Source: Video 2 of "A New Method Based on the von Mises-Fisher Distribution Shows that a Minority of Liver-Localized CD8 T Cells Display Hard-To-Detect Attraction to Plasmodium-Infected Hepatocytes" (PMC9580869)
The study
The authors film the livers of living mice after infection with Plasmodium sporozoites, track CD8 T cells in 3D, and test statistically whether each cell's movement is biased relative to the parasite.

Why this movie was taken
It is the example from the "large clustered" dataset, defined by several T cells lying within 40 µm of the parasite when imaging began. B6 mice received activated OT-1 T cells (specific for SIINFEKL, carried by this parasite) and P14 T cells (specific for an LCMV epitope, the control), then GFP-expressing P. berghei CS5M sporozoites 1.5–2 h later. Two-photon imaging began 30 min to 2 h after infection. The title card gives OT-1 cyan, P14 red, parasite green. Later frames show Imaris spots and track lines in one 3D view; the meaning of the white, green and red line colours is not stated. Stacks 1 or 2 min apart; volume about 500 × 500 × 50 µm; scale bar 100 µm; a clock is printed.

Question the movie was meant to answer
How do parasite-specific and control T cells move relative to the parasite, and does their movement show any directional bias?

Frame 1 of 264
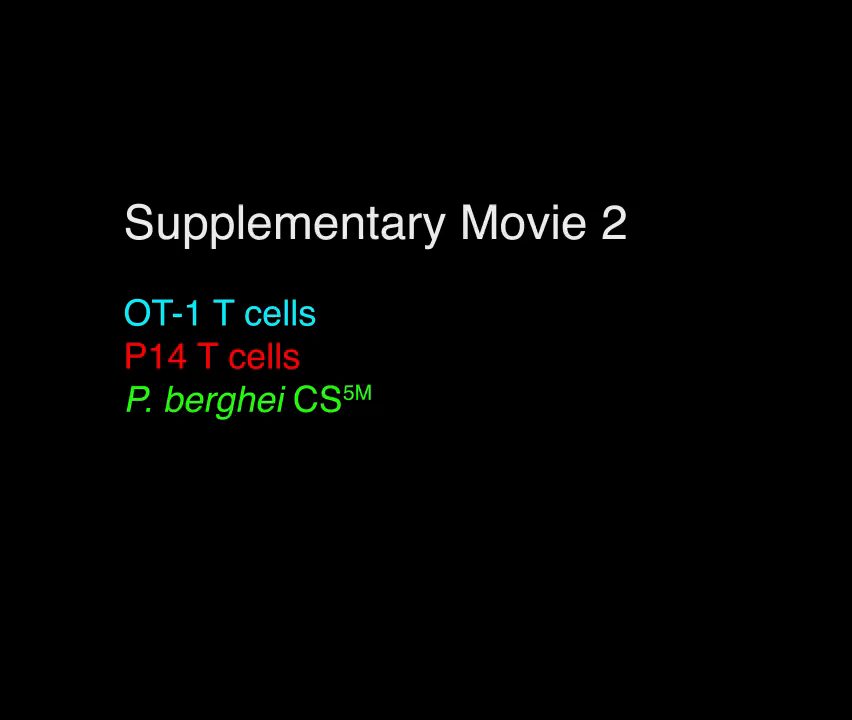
The system is the liver of a living mouse, where a *Plasmodium* sporozoite leaves the blood-filled sinusoids and settles inside a hepatocyte to grow into a liver stage. From other work, activated CD8 T cells patrol the liver largely by crawling within sinusoids, using LFA-1 to grip ICAM-1, so the vessel network constrains their paths. The infected hepatocyte can display parasite peptide on MHC class I, and a T cell whose receptor fits may stop, signal, help recruit others and eventually help kill the parasite.

The experiment separates antigen recognition from general attraction. OT-1 cells recognise the SIINFEKL carried by *P. berghei* CS5M, whereas P14 cells are equally mobile candidates that should not see antigen here. If infection or early-arriving T cells release an attractant, both populations could turn toward the parasite; if recognition alone matters, OT-1 cells should mainly arrest near it. Random crawling followed by retention could also build a cluster, so position alone does not prove attraction.

This title card names the three players but shows no cells yet. From the dataset's definition, several T cells should already lie within 40 µm of the parasite when imaging starts, so the movie probably captures an established cluster rather than its founding.

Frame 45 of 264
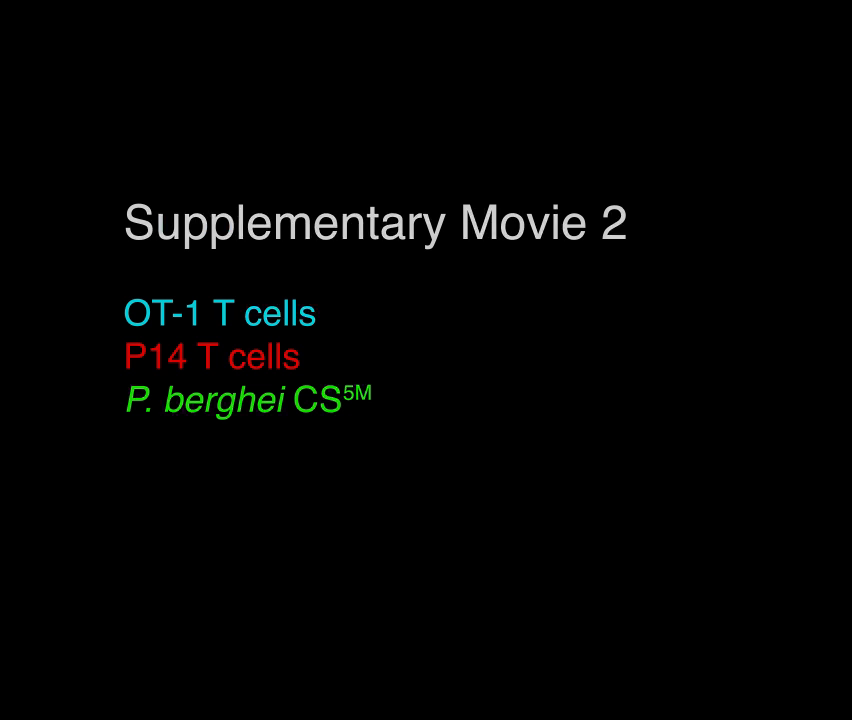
No T cell or parasite has come into view yet: the title card is only fading out, so this interval holds no liver time and says nothing about how either population moves. The dimming names reflect video editing, not a change in any cell's fluorescence.

The first tissue view will matter most for its starting arrangement. If the cluster around the parasite already mixes OT-1 and P14 cells, then recognition of SIINFEKL cannot be the only thing bringing or holding cells there, though attraction, shared vessel routes or local trapping would all remain possible. If it is nearly all OT-1, antigen-driven retention becomes the simpler reading, provided P14 cells are present in similar numbers elsewhere in the volume. Only the paths of cells still travelling toward the parasite can then separate directed approach from chance arrival followed by arrest.

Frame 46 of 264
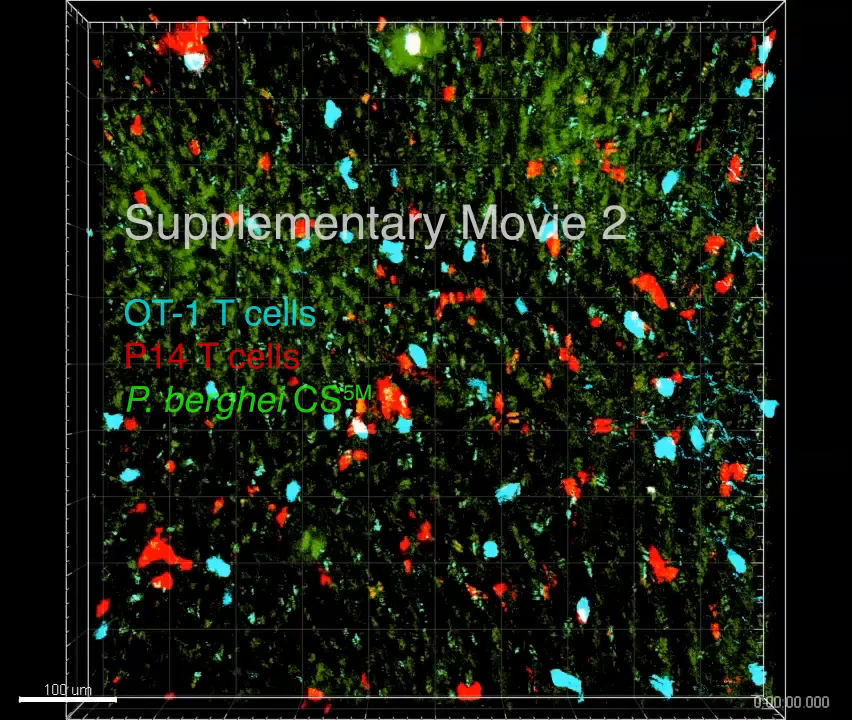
Both T cell populations are already spread through the liver as imaging opens at 0:00, so OT-1 and P14 cells have each reached this tissue and P14 cells can serve as a control here. Many cells lie apart, and some are elongated or bent, as expected of cells squeezed along sinusoids, although banding in some P14 cells suggests displacement during the stack, which would distort their shape.

Near the centre, several P14 and OT-1 cells lie close together. If the parasite is there, recognition of SIINFEKL cannot alone explain that grouping, but I cannot identify the parasite with confidence. The widespread haze in the GFP channel is probably hepatocyte autofluorescence, and bodies bright in every channel could be autofluorescent cells or overlapping signals. Fine wavy threads along one side are probably collagen, perhaps of the capsule, rather than T cell processes.

This single time point shows positions only; directional bias or arrest cannot yet be judged.

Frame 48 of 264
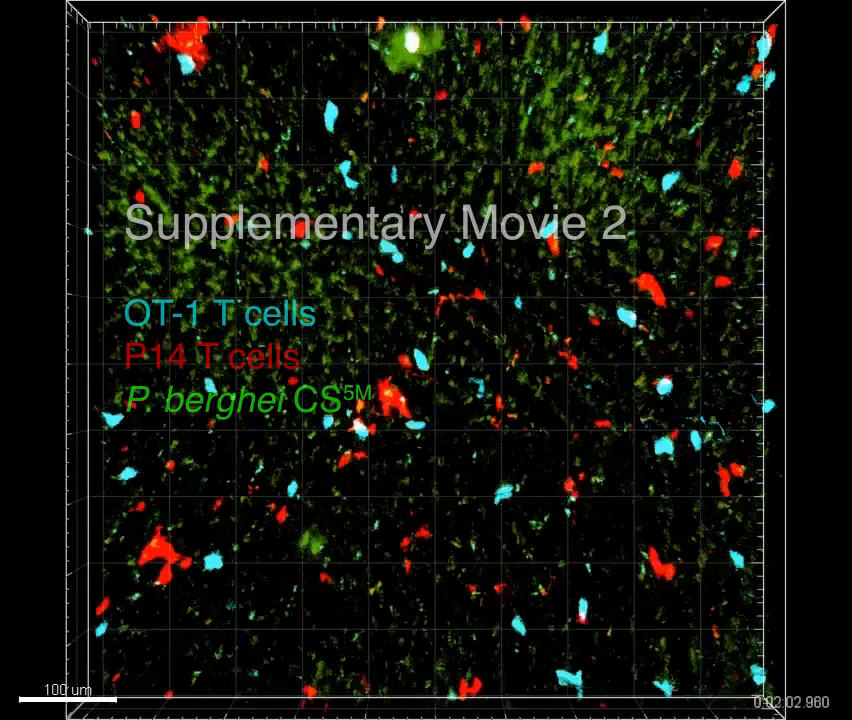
Most T cells of both kinds crawl little or not at all over these first two minutes: nearly every OT-1 and P14 cell I can match stays within about a cell length of its earlier position. Activated CD8 T cells in liver are known from other work to cover roughly 5–10 µm per minute, so many here are probably pausing or moving slowly, although a single step cannot separate pausing from arrest.

The central group persists. The large P14 body holds its place, while the OT-1 cell beside it stretches from compact to elongated and shifts slightly, so it is remodelling its shape without leaving. One OT-1 cell is no longer seen at its earlier site, and another appears about 80 µm away, too far to link as one crawling cell.

Cells and collagen-like threads look thinner or fainter together, probably from a change in signal or depth, not T cell shrinkage. The striped P14 cells smooth out nearly in place, which favours tissue motion over crawling as the cause of the banding. The parasite remains unidentified, so directional bias cannot be judged.

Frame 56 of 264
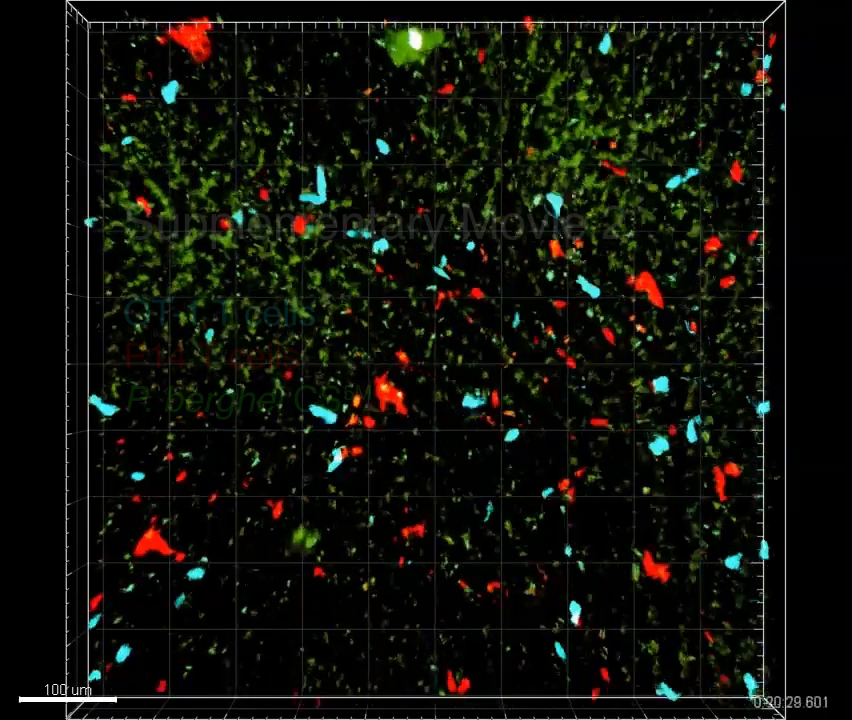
Over these 18 minutes many OT-1 cells prove to be crawling, so their small first step was partly slow movement rather than arrest. One OT-1 cell beside the large central P14-labelled body travels away from it for roughly 100 µm along a fairly straight path, about 5 µm per minute on average, as expected for sinusoidal patrol. Its neighbour also moves away, then stalls from about 12 minutes beside a thin P14-labelled object that does not crawl. Another OT-1 cell lies against a P14-labelled object until about 18 minutes, then leaves while that object stays.

Motility is mixed: a few OT-1 cells toward one side barely move, and many P14-labelled objects hold their place. The largest of these seem too big and too fixed to be single T cells, so my earlier reading of the central one as a P14 cell is doubtful; it may be a clump or a Kupffer cell that took up label, or autofluorescence.

With the parasite still unidentified, neither departures nor stalling can be read as bias or antigen recognition.

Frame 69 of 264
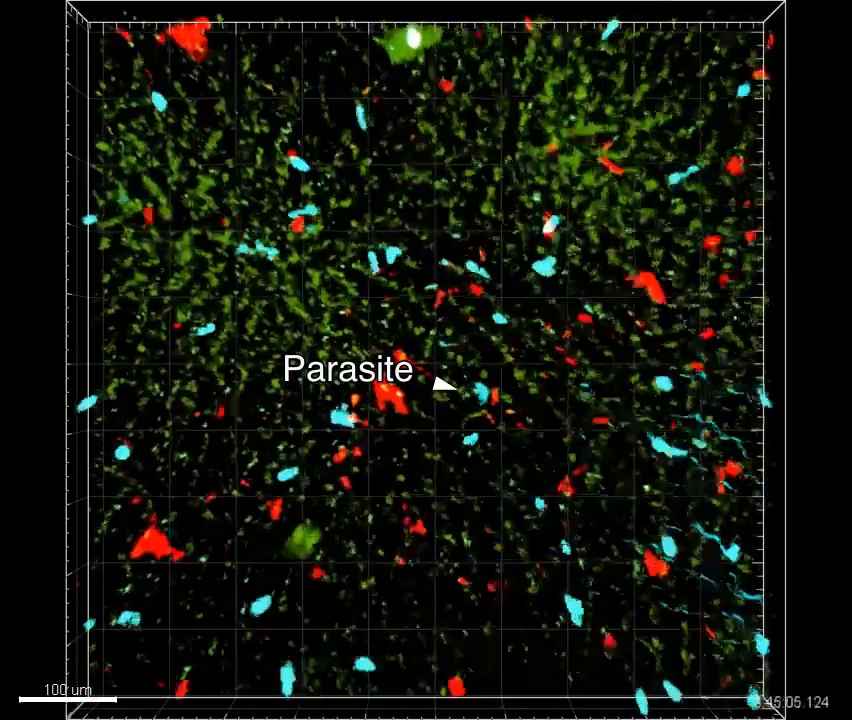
The OT-1 cell that stalled beside a thin P14-labelled object turns out to be stationed at the parasite, now marked by the authors. It stays there for the whole interval, about 25 minutes, repeatedly changing shape but barely shifting, which fits probing of an infected hepatocyte displaying SIINFEKL. The thin P14-labelled object also stays, but it has not visibly crawled since imaging began, so it may not be a T cell and says little about whether antigen is needed for retention.

I should revise an earlier reading: that OT-1 cell's departure from the large P14-labelled body took it toward the parasite, although one such path does not establish bias. A second OT-1 cell comes to roughly 25–30 µm from the first, then draws away to about 50 µm, so proximity does not always produce arrest.

Elsewhere OT-1 cells keep patrolling in differing directions, one at about 3 µm per minute, with no shared convergence obvious by eye. The large P14-labelled bodies remain fixed, strengthening doubt that they are T cells. Collagen-like threads reappear in the OT-1 channel, probably because the tissue drifted in depth.

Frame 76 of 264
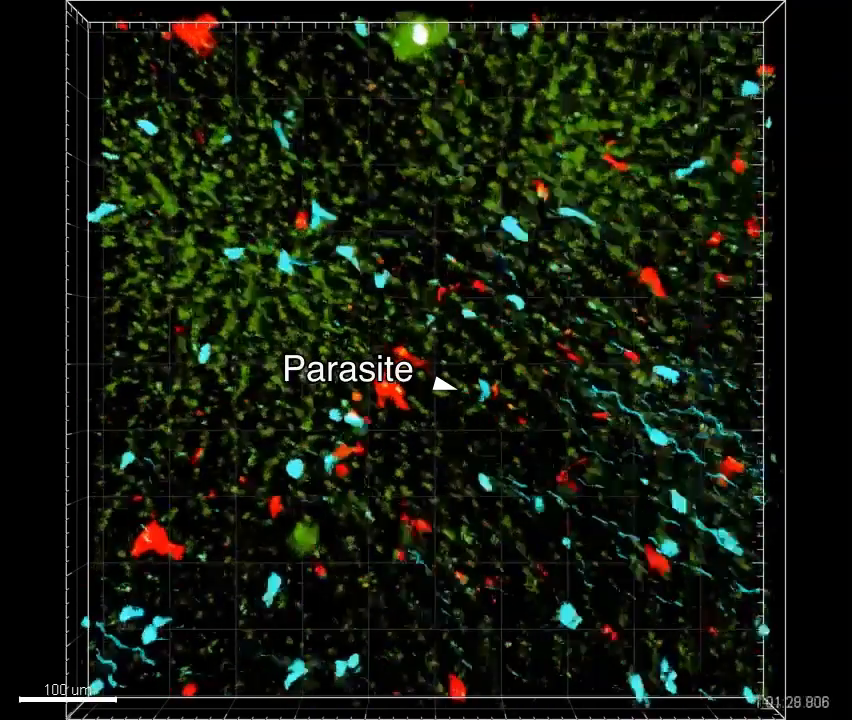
The OT-1 cell at the parasite stays engaged for another 16 minutes, close to 50 since it stalled, folding and narrowing but hardly shifting while other OT-1 cells travel. Such selective arrest fits recognition of SIINFEKL on the infected hepatocyte, though calcium signalling or killing cannot be seen. The P14-labelled object beside it also stays, so trapping remains possible.

No new cell visibly joins them. The second OT-1 cell pauses until about 53 minutes, then speeds up, ending about 95 µm from the first. Of two OT-1 cells on the far side, one nets about 50 µm away from the parasite and the other passes somewhat nearer, each at about 3 µm per minute. A small P14 cell covers about 60 µm, also outward, showing that at least some control cells patrol at similar speed.

These mixed headings look more like sinusoidal patrol with local retention than strong attraction, but a weak bias could escape the eye, and depth is hidden in this view.

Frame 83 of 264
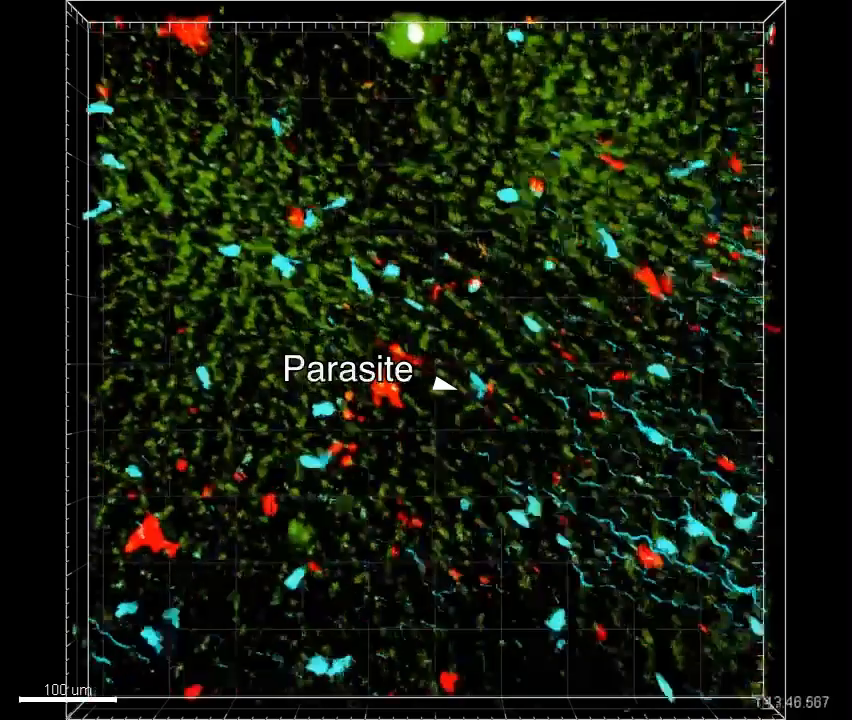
The OT-1 cell at the parasite stays anchored for another 12 minutes, for just over an hour in all. It broadens and then narrows again, so it is still remodelling its shape in place. Prolonged contact fits antigen-driven arrest, and no newcomer visibly settles there; the P14-labelled object beside it also stays, but it has never been seen to crawl.

The second OT-1 cell keeps leaving, covering about 55 µm at nearly 5 µm per minute. It stops beside a nearly stationary OT-1 cell about 115–120 µm from the parasite, so T cells can also meet and pair far from it, perhaps where they share a sinusoid.

Other OT-1 headings remain mixed: one cell drifts about 10 µm nearer the parasite, another travels some 45 µm mainly across the line to it, and one beside the large central P14-labelled body shifts away. One P14 cell creeps about 20 µm, while most other P14-labelled objects hold position. Local retention without obvious attraction remains the simpler reading. The OT-1 cells newly seen among the collagen-like threads may reflect depth drift rather than recruitment.

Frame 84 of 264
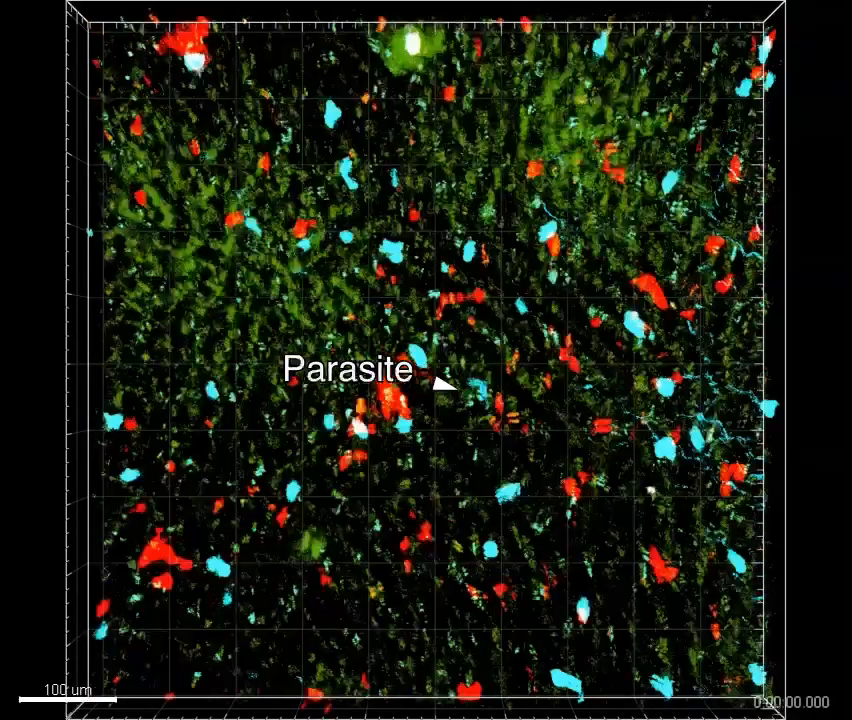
The liver has not moved forward in this interval. The clock returns from about 74 minutes to 0:00, so the changed T cell positions reflect a replay rather than a sudden relocation.

With the parasite marked, the opening scene can be reread. A dim, hook-shaped OT-1-channel signal, mixed with GFP signal, already lies close to the parasite, so an OT-1 cell may have been there from the start, separate from the bright one that arrived and stalled. OT-1 cells flanking the large P14-labelled body are much farther out, about 85–95 µm.

A thin P14-labelled object and some banded fragments also sit roughly 20–45 µm from the parasite in this flattened view. The thin one held its place through the whole run just ended, and the fragments also show in the GFP channel, so they could be autofluorescent or label-filled bodies rather than T cells. A mixed early cluster is therefore not established.

Comparing start with end, several large P14-labelled bodies occupy nearly the same sites while most OT-1 cells do not, again suggesting those bodies are not patrolling T cells.

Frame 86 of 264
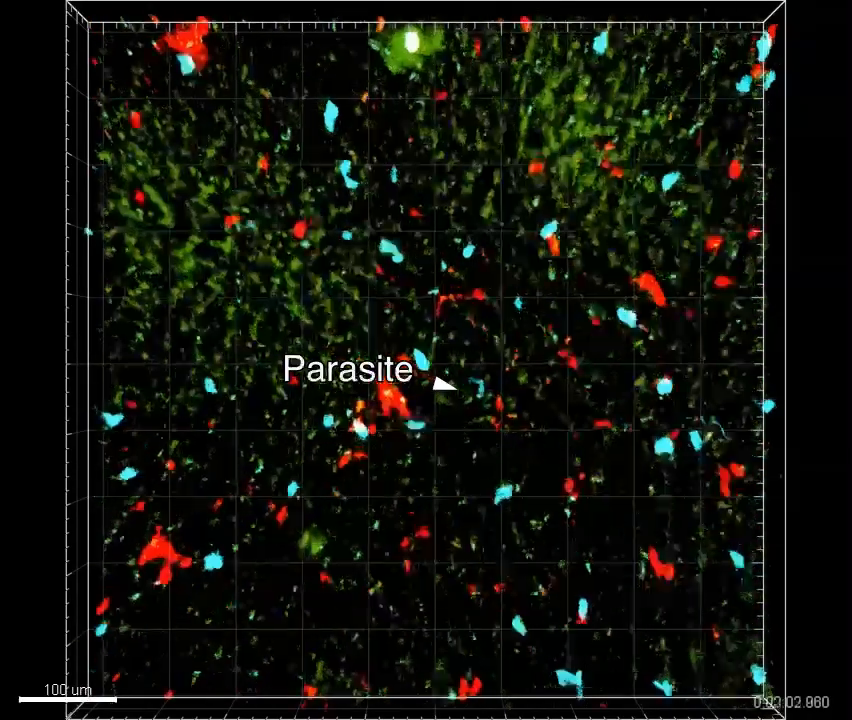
The OT-1-channel signal at the parasite holds its site through the replayed first two minutes, as a thin hook. That favours an OT-1 cell already stationed there, though it is fainter than most OT-1 cells and could include parasite GFP. Its thinning coincides with loss of signal across the tissue, so it does not show the cell shrinking or leaving. The thin P14-labelled object beside it also stays, but something that never crawls cannot be counted as a control T cell in the cluster.

Beside the large P14-labelled body, one OT-1 cell elongates and shifts about 10 µm, ending slightly nearer the parasite, while the other moves only a few micrometres. Crawling along a sinusoid could produce either movement, and neither is enough to show attraction. Most other cells of both kinds barely move. The striped P14-labelled fragments become smoother or fainter nearly in place, so their number should not be read as a count of control cells near the parasite.

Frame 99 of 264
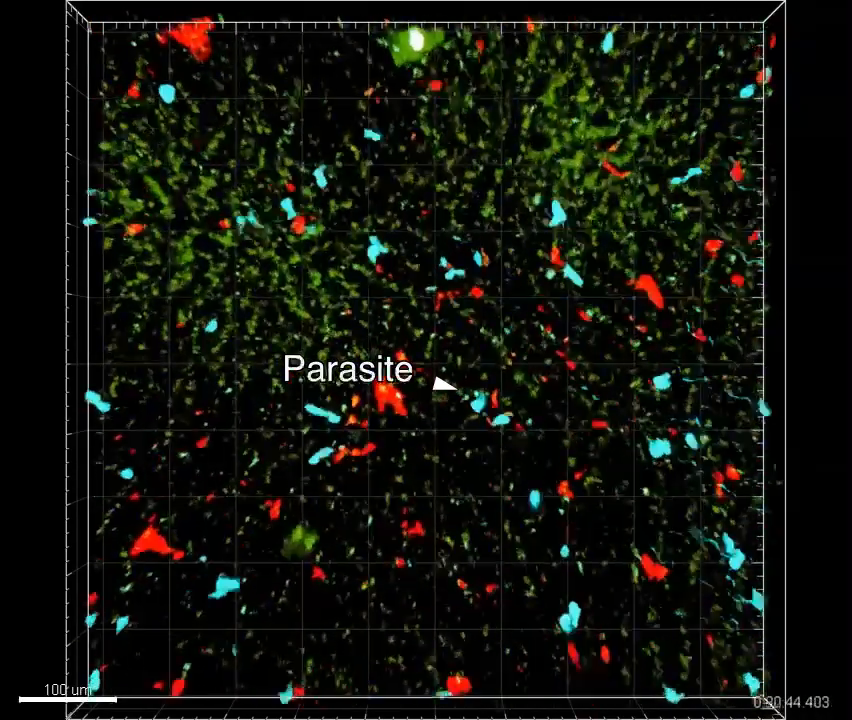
Three OT-1 cells gather at the parasite within about 12 minutes. Two that began beside the large P14-labelled body start slowly, then speed up after about 6 minutes to roughly 7–8 µm per minute and reach the parasite together along separate paths. The faint hook already there breaks into dim fragments that remain beside the first arrival, so it was probably a dim resident OT-1 cell rather than parasite signal alone.

The first arrival stays, changing shape in place, as recognition of SIINFEKL could produce. The second passes alongside within about 15–20 µm and crawls on past until about 25 minutes. It then turns back, ending within about 30 µm of the first. Near-simultaneous approach and a return would both fit local attraction, but so would branching sinusoids that lead past the infected hepatocyte.

The thin P14-labelled object holds its place throughout, and no moving P14 cell joins the group. Farther out, one OT-1 cell travels about 70 µm mostly across the line to the parasite, so attraction, if present, is not obvious at that distance.

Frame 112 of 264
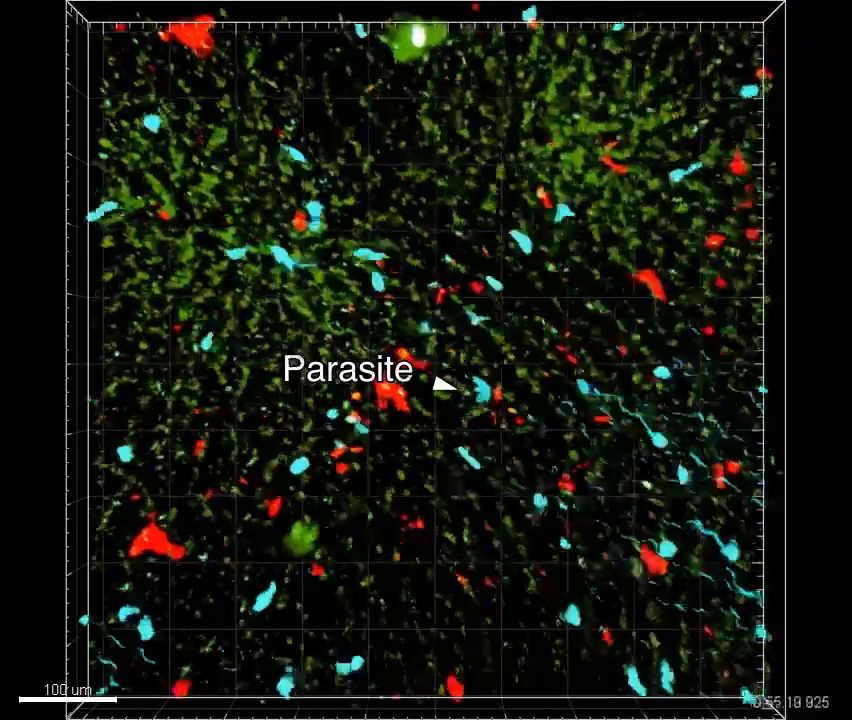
Holding a cell at the parasite is selective here, but stalling is not unique to that site. The stationed OT-1 cell changes shape yet stays for the whole interval, about 25 minutes, as does the thin P14-labelled object. The second OT-1 cell lingers about 25–30 µm from the first until roughly 37 minutes, then crawls off and slows again near 70 µm, so coming close did not commit it to staying.

Farther out, about 150 µm from the parasite, two OT-1 cells are already touching as the interval opens, stay together until nearly 50 minutes and shift only 20–30 µm. Another stays against a P14-labelled body. With no parasite marked at either site, a sinusoid bottleneck or adhesion could be holding them. My earlier phrase "selective arrest" therefore went too far: stalling alone does not demonstrate SIINFEKL recognition.

One small P14 cell passes OT-1 cells and nets about 60 µm, mostly away from the parasite, without visible lasting contact. An OT-1 cell about 75–80 µm away crosses the line to the parasite rather than approaching. I see no shared convergence.

